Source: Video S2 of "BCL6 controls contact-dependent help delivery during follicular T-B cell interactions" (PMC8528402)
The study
The authors use intravital imaging and other assays in mice to ask what the transcription repressor BCL6 does in helper T cells that help B cells. They compare T cells carrying one intact Bcl6 allele (Bcl6+/−) with T cells carrying two (Bcl6+/+).

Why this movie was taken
It films an early phase of the response, at the T zone-follicle border region of the draining lymph node, 36 h after HEL-OVA immunization, by two-photon intravital microscopy. Transferred cells are marked by fluorescent proteins: green, GFP MD4 B cells (specific for HEL); red, dsRed Bcl6+/− OT-II T cells (specific for an OVA peptide); blue, CFP Bcl6+/+ OT-II T cells, the control in the same tissue. Single panel, with text cards A and B; the sequence is played twice, and in the second playback arrowheads mark selected T-B cell contacts. Scale bar 20 µm. The frame interval and total duration are not stated in the text available.

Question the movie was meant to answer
How do T cells of the two genotypes interact with the B cells at this site and stage, and does losing one Bcl6 allele make any difference?

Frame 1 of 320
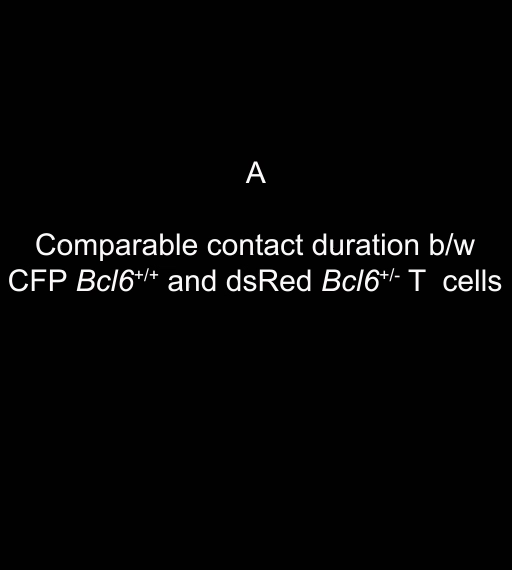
At the T zone-follicle border of a draining lymph node, antigen-activated B cells meet the helper T cells that decide whether they go on. From other work, MD4 B cells that capture HEL-OVA through their HEL-specific receptor internalise it and display OVA peptide on MHC class II, while upregulated CCR7 draws them to the border. OT-II T cells, primed by dendritic cells, gain CXCR5 and come from the other side. When an OT-II receptor recognises the peptide, the T cell slows and forms an adhesive contact, helped by integrins and SLAM-family receptors, through which CD40L and cytokines reach the B cell. BCL6 begins to rise in this period and supports the follicular helper programme, so halving its gene dose could weaken adhesion, guidance or help. With dsRed Bcl6+/− and CFP Bcl6+/+ T cells sharing the same GFP B cells and tissue, differences in contact should reflect the T cell itself, provided the labels are neutral.

No cell is visible yet: this frame is a card announcing comparable contact duration for the two genotypes. That is the authors' conclusion, still to be checked against the cells; at 36 h, BCL6 dose may simply not limit these first contacts.

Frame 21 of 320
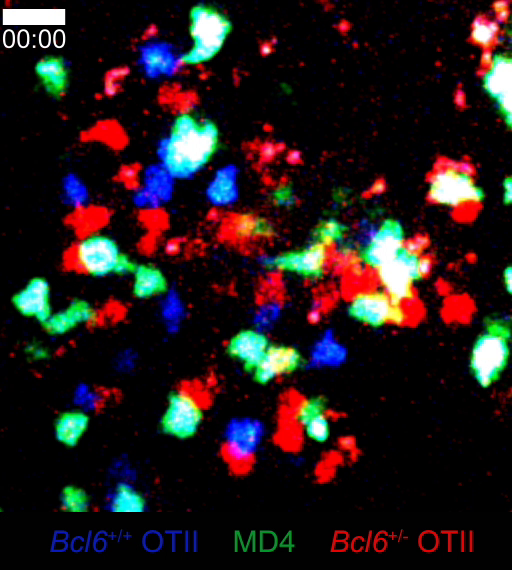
By 36 h, antigen-specific T and B cells have come together at the border closely enough to form pairs. In this first tissue view (clock 00:00), several MD4 B cells already lie flush against Bcl6+/− T cells, some in a crowded cluster with more than one T cell within reach. Bcl6+/+ T cells also touch B cells: one adjoins a large B cell, and another meets the thin tail of a tapered, probably crawling, B cell. Both genotypes have therefore reached the B cells, so one Bcl6 allele is enough for arrival, as expected if CCR7 and early CXCR5 bring the partners together.

Contact does not yet mean help. T cells of the two genotypes also abut each other, so some adjacency probably reflects crowding or overlap in depth. GFP B cells also register in the CFP channel, so only separate CFP bodies count as control T cells. Only persistence over time will separate antigen-driven adhesion from passing collisions.

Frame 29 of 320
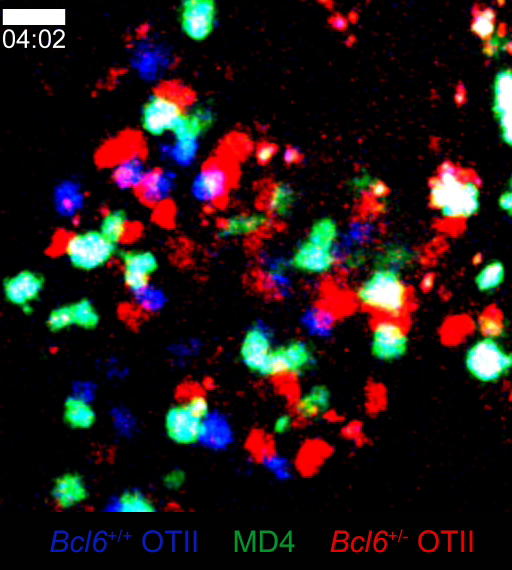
Contacts of both genotypes now begin to separate into held and passing ones, as expected if antigen recognition overrides the crawling that brings cells together. Over four minutes, the round B cell at the left keeps a Bcl6+/− T cell pressed to its flank, and the lower B cell keeps another as a cap. A Bcl6+/+ T cell likewise stays against the large upper B cell, which a Bcl6+/− T cell also comes to abut.

Other cells are still searching. The tapered B cell retracts its tail and leaves its Bcl6+/+ neighbour, supporting the crawling reading. A different Bcl6+/+ T cell moves away from a Bcl6+/− T cell and reaches the lower B cell by about 03:30, joining the one already there. One B cell can thus adjoin T cells of both genotypes, probably sampling its peptide in parallel.

Stable pairing evidently does not need both Bcl6 alleles over this short span, but a few pairs cannot show equal durations. T cells whose signals overlap may simply be passing at different depths.

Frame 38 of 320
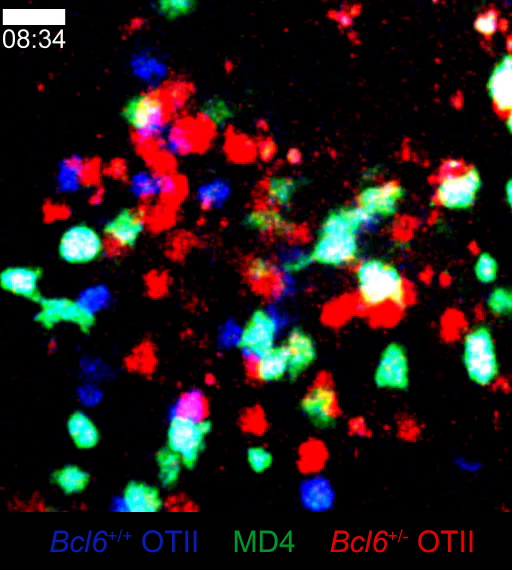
Many pairs now turn over, so adhesion at the border is reversible: T cells of either genotype can release one B cell while neighbouring pairs hold. The Bcl6+/− T cell I described as held on the round left B cell separates by about 08:00, so that contact was less stable than my last note suggested. A Bcl6+/+ T cell loses its B cell, which probably leaves the imaged depth, and by 08:34 touches a branched B cell nearby, as a helper cell surveying successive partners would.

Other contacts persist. The bright right-centre B cell keeps its Bcl6+/− T cells while the B cell below them elongates and crawls away. Differences in peptide display or integrin engagement could explain this, but the movie shows neither. On the lower B cell, the Bcl6+/+ T cell seems to slide to the pole its Bcl6+/− competitor occupies, where their signals overlap; stacking in depth is possible.

Holding and release thus occur in both genotypes, though too few pairs are resolved to compare durations.

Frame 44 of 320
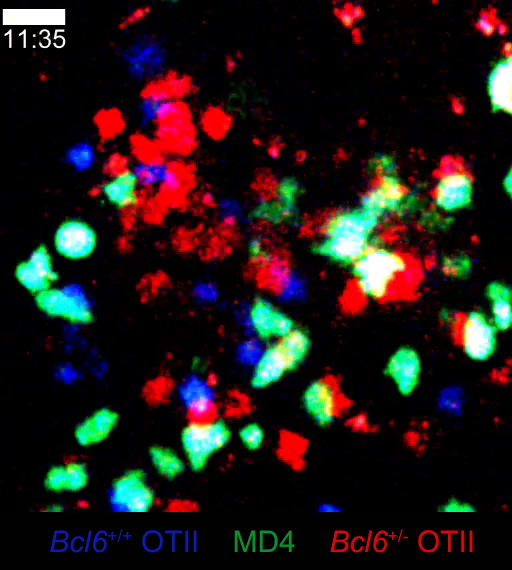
Antigen-bearing B cells are now both holding T cells and picking up new ones, while motile B cells still trade partners. The branched B cell compacts yet keeps its Bcl6+/+ T cell for the full three minutes, and the bright right-centre B cell keeps Bcl6+/− T cells against its flank, so both genotypes sustain contact through shape change. A Bcl6+/− T cell also joins the elongated B cell at the right by about 10:05 and stays, as expected if recognition has arrested it.

By contrast, a B cell crawls roughly 13 µm along the T-cell cluster, leaving one Bcl6+/− T cell behind and meeting another. In the same upper-left area, a mixed-genotype T-T pair separates, supporting crowding as a cause of some adjacency.

On the lower B cell, the overlapping T cells resolve by 11:35: the Bcl6+/− cell lies at the B-cell interface and the Bcl6+/+ cell beyond it. This could be displacement or chance movement, not evidence of stronger adhesion.

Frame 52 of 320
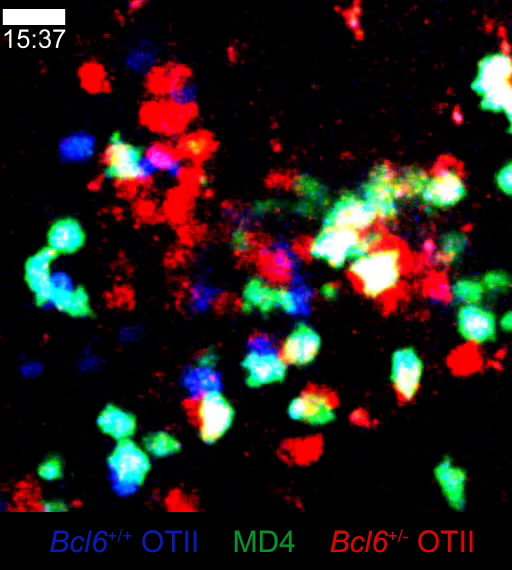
Engaged T cells can now be seen moving with their B cells or repositioning on them, so adhesion need not mean arrest. Near the lower edge, a B cell stretches and crawls several micrometres while its Bcl6+/+ T cell stays at the rear. In earlier lymph-node imaging, B cells likewise led such pairs and towed the T cell.

On the lower B cell, a second Bcl6+/− T cell joins the first by about 13:36; Bcl6+/− signal shifts to the flank while the Bcl6+/+ cell regains the top. The earlier apparent displacement was therefore temporary and says little about relative adhesion.

Elsewhere, a B cell sends a thin process toward a Bcl6+/+ T cell, then withdraws it and settles against another. The elongated body below it resolves into two B cells, one keeping its Bcl6+/+ partner, the other beside Bcl6+/− signal. They were probably neighbours, though division is not excluded. The bright right-centre B cell still holds Bcl6+/− T cells, so both genotypes keep sustaining contacts.

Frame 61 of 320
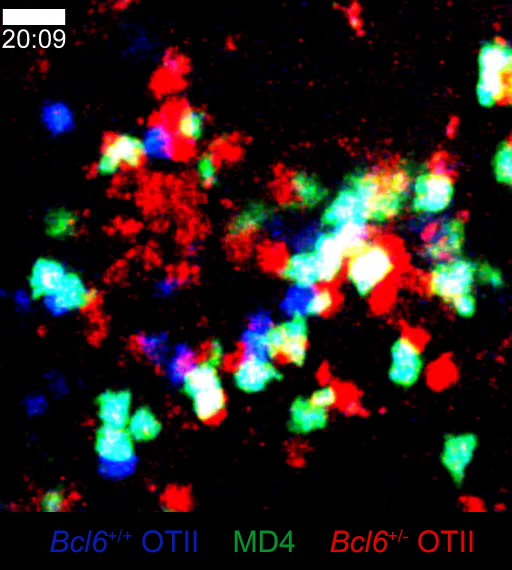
Partner exchange now extends to long-held pairs on two neighbouring B cells. The Bcl6+/− T cell that joined the elongated right-hand B cell around 10:05, and had slid beneath it, detaches by about 16:38 and stays free nearby. The B cell to its left, which earlier crawled away from the bright right-centre B cell and gained a different Bcl6+/− T cell at its lower end around 14:36, carries that T cell on its side by 17:08; the T cell then leaves and reaches a small B cell to the lower left by about 19:09. Meanwhile Bcl6+/− signal stretches from the bright right-centre B cell to the vacated partner, touches it by 18:39, and splits by 20:09 into a body at each B cell. This is probably one T cell crawling across while another stays, though a single T cell briefly bridging both is possible.

Bcl6+/+ T cells also hold on: one remains at the rear of the B cell near the lower edge, and another stays with the branched B cell as its round B-cell neighbour moves off. On the lower B cell, the Bcl6+/+ T cell nearly detaches at 17:08 but re-engages, while Bcl6+/− signal shifts around the flank to the opposite pole. Both genotypes therefore maintain contacts dynamically, and brief gaps could make durations look shorter than the full engagement.

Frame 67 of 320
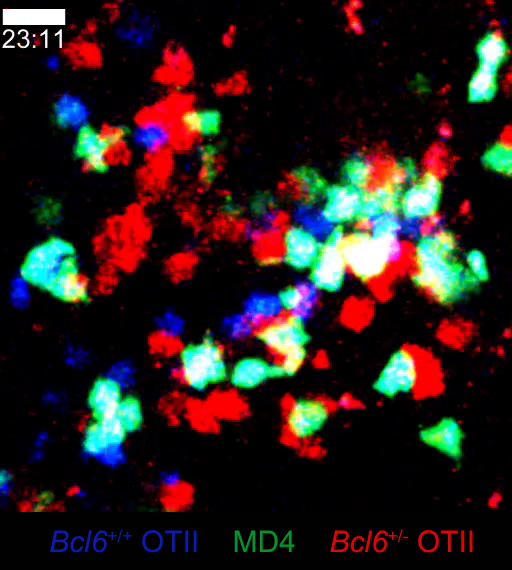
The helper-cell pool is both releasing and recruiting B cells, so contact loss occurs for both genotypes in this interval. On the lower B cell, the Bcl6+/− T cell is still at its far pole at 22:10 but has pulled off by 22:40, and the Bcl6+/+ T cell fades from the other end over the same minute as another Bcl6+/− T cell comes close, so it has left or dropped out of the imaged depth. Its earlier re-engagement was short-lived, and the two losses come too close together to suggest a BCL6-dose effect.

Elsewhere, a Bcl6+/− T cell stretched from the bright right-centre B cell detaches and rounds up as another stays, supporting more than one T cell there. To its lower right, the Bcl6+/− T cell that had been free since leaving the right-hand B cell finds a new partner: by 21:40, after about five minutes unattached, it joins a B cell already bearing a Bcl6+/− T cell. Their signals merge along a broadened interface by 23:11, compatible with recognition-driven spreading, though overlap could look similar. Near the lower edge, a Bcl6+/+ T cell still holds its B cell, showing that the control genotype also keeps lasting contacts amid the turnover.

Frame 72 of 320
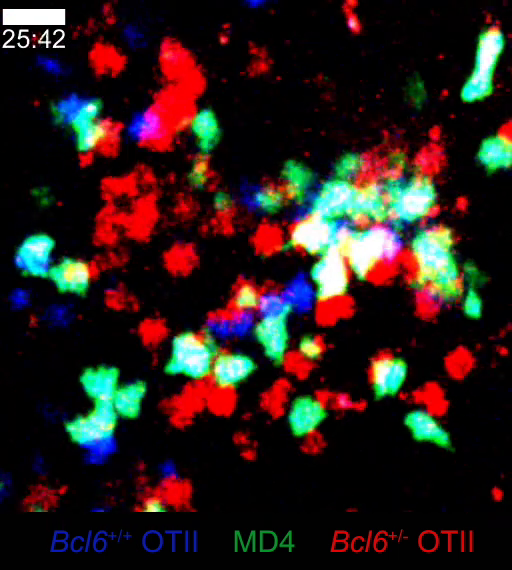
Release and re-engagement follow within minutes, so a free Bcl6+/− T cell here is often between partners. The T cell that had rounded up below the bright right-centre B cells crawls back, touches the neighbouring B cell's lower end by 25:11 and caps it at 25:42. On the B cell to the lower right, the merged Bcl6+/− signal separates: one T cell rounds off by 24:11, while other Bcl6+/− signal moves to the B cell's opposite flank, probably the second T cell sliding around it. The broad interface I considered possible spreading was thus at least partly two adjoining T cells.

Bcl6+/+ T cells behave similarly. One still holds its B cell near the lower edge as another leaves that B-cell group. At the upper left, a B cell extends onto a Bcl6+/+ T cell while keeping Bcl6+/− signal on its other side. This B cell can probably receive contact-dependent signals from both genotypes, though depth overlap remains possible.

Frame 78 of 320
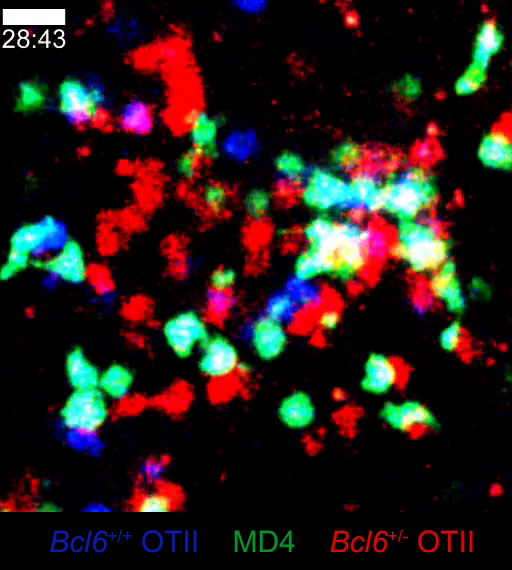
T cells on engaged B cells often slide over the surface rather than staying at one spot, so contact can persist while its site shifts. Toward the lower right, a Bcl6+/− T cell meets a tapered B cell by about 26:42, then its signal crosses to the opposite side by 28:43; passing in depth could look similar. Above them, a crawling B cell meets another Bcl6+/− T cell by 28:13, showing that B-cell movement also creates encounters.

Long contacts continue in both genotypes. A Bcl6+/+ T cell still trails its B cell near the lower edge, and a Bcl6+/− T cell stays beneath a central B cell as they shift together. At the left, a B cell stretches around its Bcl6+/+ partner.

Release is also shared: a Bcl6+/+ T cell leaves a faint B cell beside the main cluster by 27:12, and the newly formed Bcl6+/− cap appears lost by 28:43, suggesting that brief re-engagement is not commitment.

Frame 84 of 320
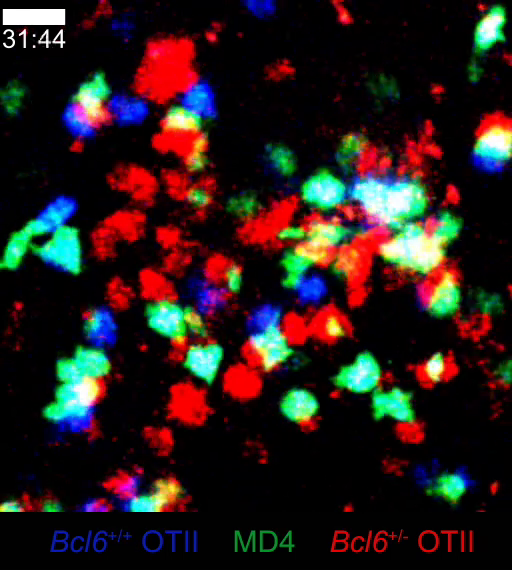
Both genotypes are still exchanging partners, and single B cells again engage T cells of each. Near the lower edge, the Bcl6+/+ T cell keeps its long contact as Bcl6+/− signal appears on the B cell's flank by 30:44. At the far right, a B cell capped by a Bcl6+/− T cell gains Bcl6+/+ signal at its opposite pole. In the upper left, a Bcl6+/+ T cell crawls to a small B cell already bearing Bcl6+/− signal. Such sharing fits parallel recognition of the same peptide, although depth overlap could mimic some of it.

The Bcl6+/− T cell beneath the central B cell detaches and is a separate round cell by 31:44, so that contact, though long, was reversible. Toward the lower right, another Bcl6+/− T cell leaves its B cell around 30:14 and probably joins a smaller B cell moving past. At the left, the Bcl6+/+ T cell stays attached as its B cell changes shape; this one difference cannot establish a BCL6-dose effect.

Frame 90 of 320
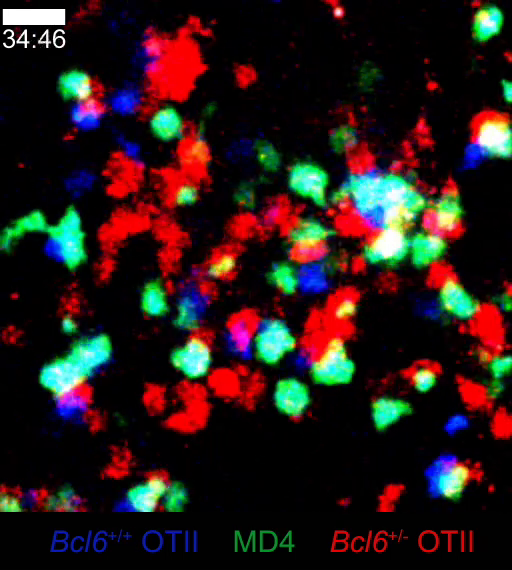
Shared B cells are now losing and gaining T cells of both genotypes, so one partner does not exclude the other and sharing does not last. The central B cell keeps a Bcl6+/+ T cell on top and a Bcl6+/− T cell on its flank until 33:45; their signals then overlap beside it and have largely separated from it by 34:46. Such near-joint loss points to something common, such as B-cell movement or weaker peptide display, more than to BCL6 dose.

To its right, two Bcl6+/− T cells come together and meet a B cell shifting toward them by 33:45, broadening the interface a minute later. Near the lower-right edge, one Bcl6+/− transfer can be followed: the T cell leaves a B cell by about 33:15 and comes against the B cell below, beside its Bcl6+/+ partner, by 33:45.

Near the lower edge, the long-held Bcl6+/+ T cell still touches its B cell, but Bcl6+/− signal now sits at the edge of that interface and lies largely over the Bcl6+/+ body by 34:46, so the contact may be ending. The far-right B cell stays shared, and a Bcl6+/+ T cell remains beside a small B cell below the main cluster throughout, so three-minute contacts persist in both genotypes.

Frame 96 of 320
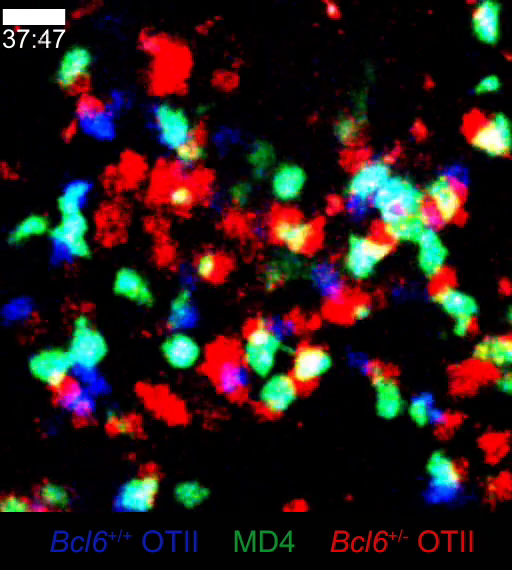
T cells of both genotypes are moving between antigen-bearing B cells, and one transfer can now be followed. The Bcl6+/+ T cell sharing the far-right B cell stretches away but keeps a thin trailing contact until about 36:47, while its front already reaches Bcl6+/− signal on a B cell beside the main cluster; by 37:17 it has let go and settles against that second, Bcl6+/−-engaged B cell. It thus hardly searched between partners, and the Bcl6+/− T cell it left behind stays. Another Bcl6+/+ T cell leaves a faint central B cell around 36:17 and comes to abut a Bcl6+/− T cell.

Re-engagement occurs too. The central B cell, largely free earlier, elongates as a Bcl6+/− T cell caps it by 37:17, with Bcl6+/+ signal alongside. To its right, Bcl6+/− signal shifts around a bright B cell and ends between it and the round B cell below, so one T cell may be bridging both.

Near the lower-right edge, a Bcl6+/+ T cell slides from its B cell's flank to the lower pole without visible detachment, while a Bcl6+/− pair above the central B cell also holds. Persistence and exchange therefore still occur in both genotypes.

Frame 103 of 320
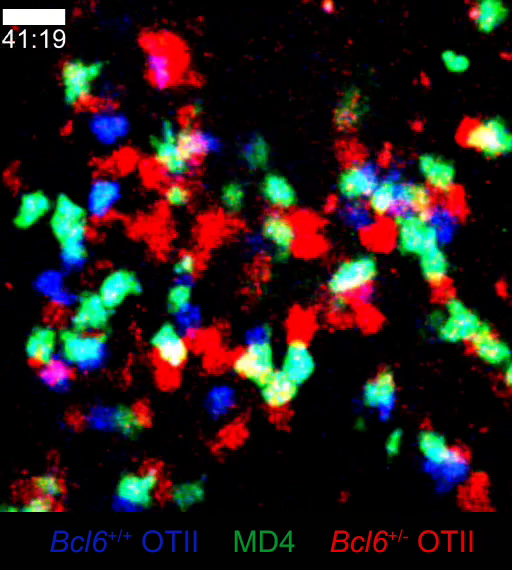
Both genotypes are still making, keeping and ending contacts, and one new encounter can be followed from its start. A Bcl6+/− T cell crawls to the isolated round B cell left of centre, touches its lower side by 39:18 and caps it by 40:18. The B cell then tapers while the T cell stays attached, as expected if recognition triggers adhesion and cytoskeletal remodelling, although B-cell crawling could produce the same shape.

On the elongated left B cell, one Bcl6+/+ T cell leaves the upper end by about 39:18 while another stays at the lower pole, so release is local to individual contacts. A small B cell nearby largely keeps its Bcl6+/+ partner, and so does the B cell near the lower-right edge. In the central group, a Bcl6+/− T cell caps the bright B cell by 40:49.

A mixed-genotype T-T pair separates, again favouring crowding. The left B-cell body resolves into two; a hidden neighbour emerging is likelier than division.

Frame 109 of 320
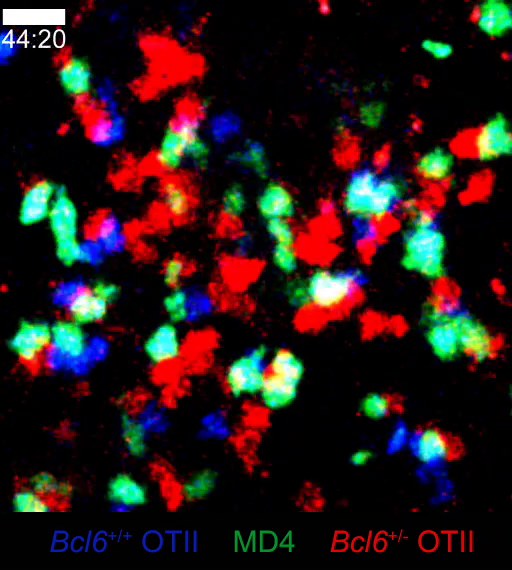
T cells of both genotypes keep changing partners, and one Bcl6+/− transfer can be followed. The Bcl6+/− T cell capping the right member of the central B-cell trio holds until 42:19, detaches by 42:50 and crawls to the underside of the bright B cell above, where Bcl6+/− signal lies by 44:20. As it leaves, other Bcl6+/− signal becomes visible between two B cells of the trio, so one T cell may be touching both.

The isolated B cell left of centre loses its taper and rounds up while keeping its Bcl6+/− partner underneath, so the taper was not a lasting consequence of engagement. A second Bcl6+/− T cell comes against its flank.

Bcl6+/+ T cells show the same range: one shifts from beneath a small central B cell to its side and stays, while another leaves a B cell toward the lower right by 43:50, after a contact of about four and a half minutes, and approaches the shared B cell below. That B cell keeps a Bcl6+/− T cell at its edge, but one such outcome again shows no clear genotype bias.

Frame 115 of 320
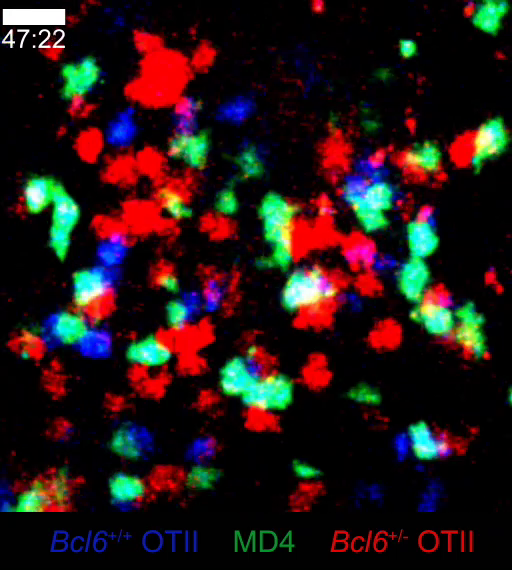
Contacts of both genotypes keep dissolving, holding and re-forming, and release is again local. The isolated B cell left of centre tapers toward its flanking Bcl6+/− T cell, which stays attached, while the Bcl6+/− T cell underneath pulls away by 46:21 and rounds up. In the central B-cell group, a Bcl6+/− T cell emerges from the right member's flank and is free by 46:51; another lies beneath that B cell.

Bcl6+/+ T cells do likewise. The one at the lower pole of the elongated left B cell separates by about 45:51, ending a contact that had outlasted its neighbour's, while the small central B cell keeps its Bcl6+/+ partner throughout. Just below the elongated cell, a Bcl6+/− cap emerges under a B cell that keeps its Bcl6+/+ partner, giving another shared B cell.

Bcl6+/− signal also lines the flank of the central B-cell column from about 44:50, compatible with adhesive spreading or depth overlap. Neither genotype is visibly confined to brief contacts.

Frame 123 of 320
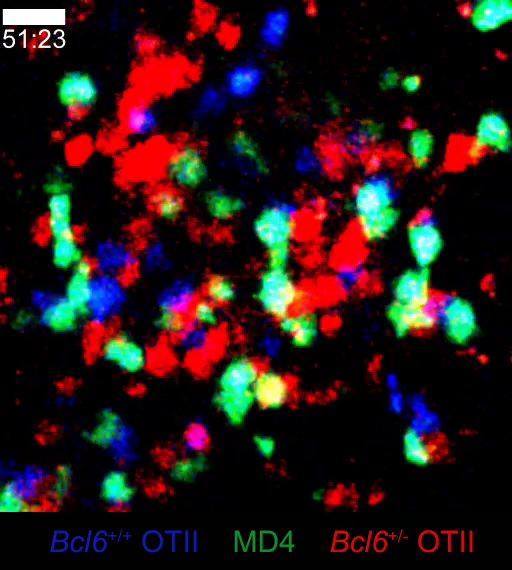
Contacts of both genotypes persist here even as T cells reposition on their B cells. The Bcl6+/− T cell at the far right stays against its B cell for the full four minutes. Near the lower-right edge, one B cell carries a Bcl6+/− T cell and two Bcl6+/+ T cells. One Bcl6+/+ T cell, which reached the B cell's far side by about 47:52, slims and pulls off from about 50:23, while the other moves from the side to the B cell's upper end by 50:53 and keeps touching it; Bcl6+/− signal stays on the flank. Two T cells of the same genotype on the same B cell thus behave differently, so something other than BCL6 dose must help set when a contact ends.

In the central B-cell group, Bcl6+/− signal spreads across the right member as the T-cell body below disappears from view, probably because the T cell slides above or beneath it. The isolated B cell to the left shows a transient overlap of this kind around 49:00, so neither need mean membrane exchange.

On the left, a Bcl6+/− cap leaves a shared B cell while a Bcl6+/+ T cell remains alongside that group. The bright right-centre B cell, by contrast, keeps its Bcl6+/− partners as a neighbouring B cell extends to touch it. Release still shows no consistent BCL6-dose bias.

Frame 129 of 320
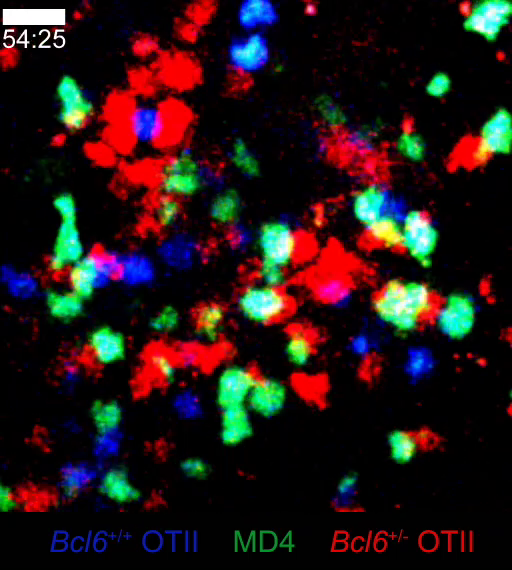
T cells of both genotypes release B cells in this interval while neighbouring contacts hold. In the central trio, the Bcl6+/− T cell overlying the right member emerges at its side by 51:54, pulls off around 53:24 and is free by 53:55. The B cell is left without obvious dsRed signal, so the earlier overlap was a T cell passing above or beneath it rather than lasting membrane transfer.

Near the lower-right edge, the Bcl6+/+ T cell at the B cell's upper end stretches away behind the one that had already left, still touches by a narrow tail at 52:24, lets go by 52:54 and crawls off, while Bcl6+/− signal stays on the flank. Its shift to the upper end was thus probably the start of departure, and the narrow tail suggests that adhesion yields last at the T cell's rear. A Bcl6+/+ T cell also leaves the left B-cell group.

New and lasting contacts are equally mixed: a Bcl6+/− T cell joins the small B cell below the central column by 51:54, and the B cell above the right-centre group keeps its Bcl6+/+ partner as it gains Bcl6+/− signal underneath.

